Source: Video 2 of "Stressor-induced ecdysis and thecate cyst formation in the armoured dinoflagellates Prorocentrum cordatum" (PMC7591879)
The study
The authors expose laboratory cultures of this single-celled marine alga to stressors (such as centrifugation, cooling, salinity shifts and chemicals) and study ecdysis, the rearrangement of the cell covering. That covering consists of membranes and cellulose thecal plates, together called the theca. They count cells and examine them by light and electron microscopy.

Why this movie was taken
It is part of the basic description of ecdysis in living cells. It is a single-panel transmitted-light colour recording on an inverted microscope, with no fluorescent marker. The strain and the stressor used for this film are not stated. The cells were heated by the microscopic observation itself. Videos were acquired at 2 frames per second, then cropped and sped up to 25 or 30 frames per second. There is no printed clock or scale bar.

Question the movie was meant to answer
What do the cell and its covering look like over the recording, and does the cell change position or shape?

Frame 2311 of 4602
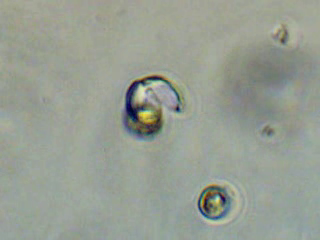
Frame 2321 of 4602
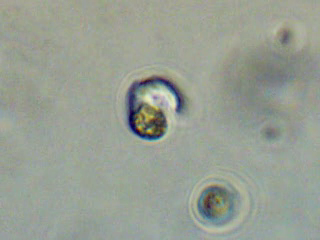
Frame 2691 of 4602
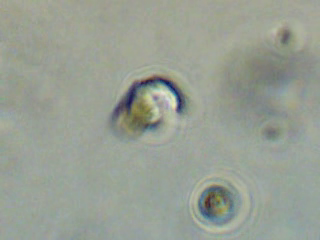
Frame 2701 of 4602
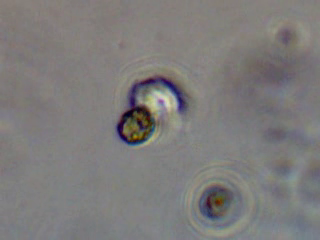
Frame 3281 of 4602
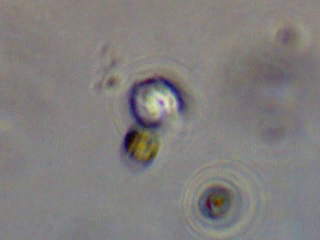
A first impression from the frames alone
Rapid jerking appears late, possibly as flagellar activity returns or the cell is freed from the floor. Sampled early frames show slow creep without streaking. The notes place the first smear near frame 1889 and common jerking after 2321. The increase broadly accompanies the growing height offset from the theca. Recovery or regrowth of flagella after ecdysis, release from surface drag, and a response to accumulating heat are all possible. The second cell sits in the same field and does not smear, so heat alone does not make every cell jerk.

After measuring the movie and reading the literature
Freshly moulted alga creeps first, then jerks
In one film of one stressed algal cell that had left its shell, the cell crept smoothly for over a third of the recording and later moved in bouts of jerks; why it changed was not tested and cannot be told from the film.

The cause of the jerking could not be tested: no flagella are resolved, no temperature or height is recorded, and there is one cell. The one cause that could be examined, release from contact with the old theca, was not supported. At 30-60 px from the theca centre the cell smeared in 0/93 kept frames early, 0/37 in the middle and 27/170 late.

What is seen is real. One round, naked Prorocentrum cell circles its empty theca. It creeps through the first third with crisp granules, and later is repeatedly smeared while its surroundings mostly stay sharp. Strong smears occur in 0/217 kept frames before 1737, 3/73 up to 2320, 11/47 up to 2696 and 33/239 thereafter. They peak around 2649-3577 and then thin out. Larger steps between samples, which do not depend on exposure, rise too. In smeared frames the theca rim and debris keep a median 98% of contrast, though the worst frames fall to about 75%.

Several results limit this. Mild blur exists early (8/217 below 0.8), and an added 3-5 px blur was mostly missed, so only strong early jerks are excluded. Light and noise change at 2697. Before that change the rise holds (p = 0.003-0.010), but only 7/94 smears remain between 1737 and 2697 once frames near refocusing are dropped. Video 1 contains frames close to mixtures of their neighbours; if the same editing was used here, a smear shows displacement, not speed.

The pattern did not recur in the only other movie. There the naked cell lurches at escape and is then quiet, although it is followed only briefly.

The paper shows flagella at and before theca shedding, so regrowth of flagella need not explain a late onset. The authors attribute slow movement to heating. My leading account, at about 40%, is flagella already present moving a cell that gradually leaves the floor; the operator's refocusing fits, but height rises with time and jerking later wanes. Spontaneous mode switching, as in mucus-held P. pervagatum, is a serious rival, as are recovery from stress, heat and a partial imaging effect.

The paper reports slow motility, not this change of style, in the text and figures examined. What is left as new is the order creep, then jerks, in one cell. Many ecdysed cells filmed fast at fixed temperature, with visible flagella and measured height, would decide it.

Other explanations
1) Recovery of beating or flagellar lengthening after stress, about 20%. For: timing; ecdysed cells are said to be stressed. Against: flagella present at shedding; travel from frame 1; decline after about 3600.
2) Spontaneous switching between quiet and jumping modes, perhaps on invisible mucus, about 20%. For: PMC10384473 describes rotating, still and choppy jumping modes; bouts come and go here; jerk axis (about 110 deg) near the cell-to-theca radius (about 102 deg) in 2697-3300. Against: modes there switch about once a minute, whereas here some 14 nominal minutes lack a strong smear; the axis is not radial in 3945-4257; no mucus seen.
3) Accumulating heat or light, about 10%. For: authors name heating. Against: temperature not recorded; jerks thin out while exposure continues; cell 2 does not jerk, though it may be immotile.
4) Imaging artefact, about 10%. Illumination, colour and noise change at 2697, so exposure may have changed. Video 1 has frames that are near mixtures of neighbours (frame 449: alpha 0.41, residual 4%), so speed-up blending is likely there; in the main movie it could not be tested because only every 8th frame is kept. Smear length is therefore not speed. Against it as whole cause: the rise before 2697 (p = 0.003-0.010) and larger steps; but only 7/94 smears survive exclusion of refocus neighbourhoods.
Passive flow or passing swimmers: possible, weak, as theca, debris and cell 2 stay put.

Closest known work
Nearest: PMC10384473 (opened). In the P. pervagatum passages read, cells alternate slow rotation (held by the longitudinal flagellum), stillness and short choppy jumps, and make jerky movements of a few µm while feeding. Same: bouts of jerks in a held Prorocentrum. Differs: not newly ecdysed or heat-stressed, modes switch about every minute. PMC7591879 (source, opened): same film; slow motile naked cell, flagella regrown before escape; no transition. PMC9959387 (opened): review; motility regained soon after excystment, no time course. PMC12192581 (opened): cold-induced P. cordatum cyst transcriptome; no jerking in passages read. Left as new: only the order creep-then-jerks in one ecdysed P. cordatum cell.

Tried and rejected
Colour-threshold tracker: lost the cell over the theca and on entry of cell 2; its early 'smears' (17, 961, 1641-1713) were tracking errors. First Video 1 tracking ran out of memory; the 'upper' cell track there was lost later and is not used. A jerk axis always radial to the theca: rejected. Release from theca contact as the switch: not supported. Jerks per minute: not estimated, since one frame in eight is kept and the clock is uncertain. Blending in the main movie: not testable. Searches covered open PMC titles and abstracts only.

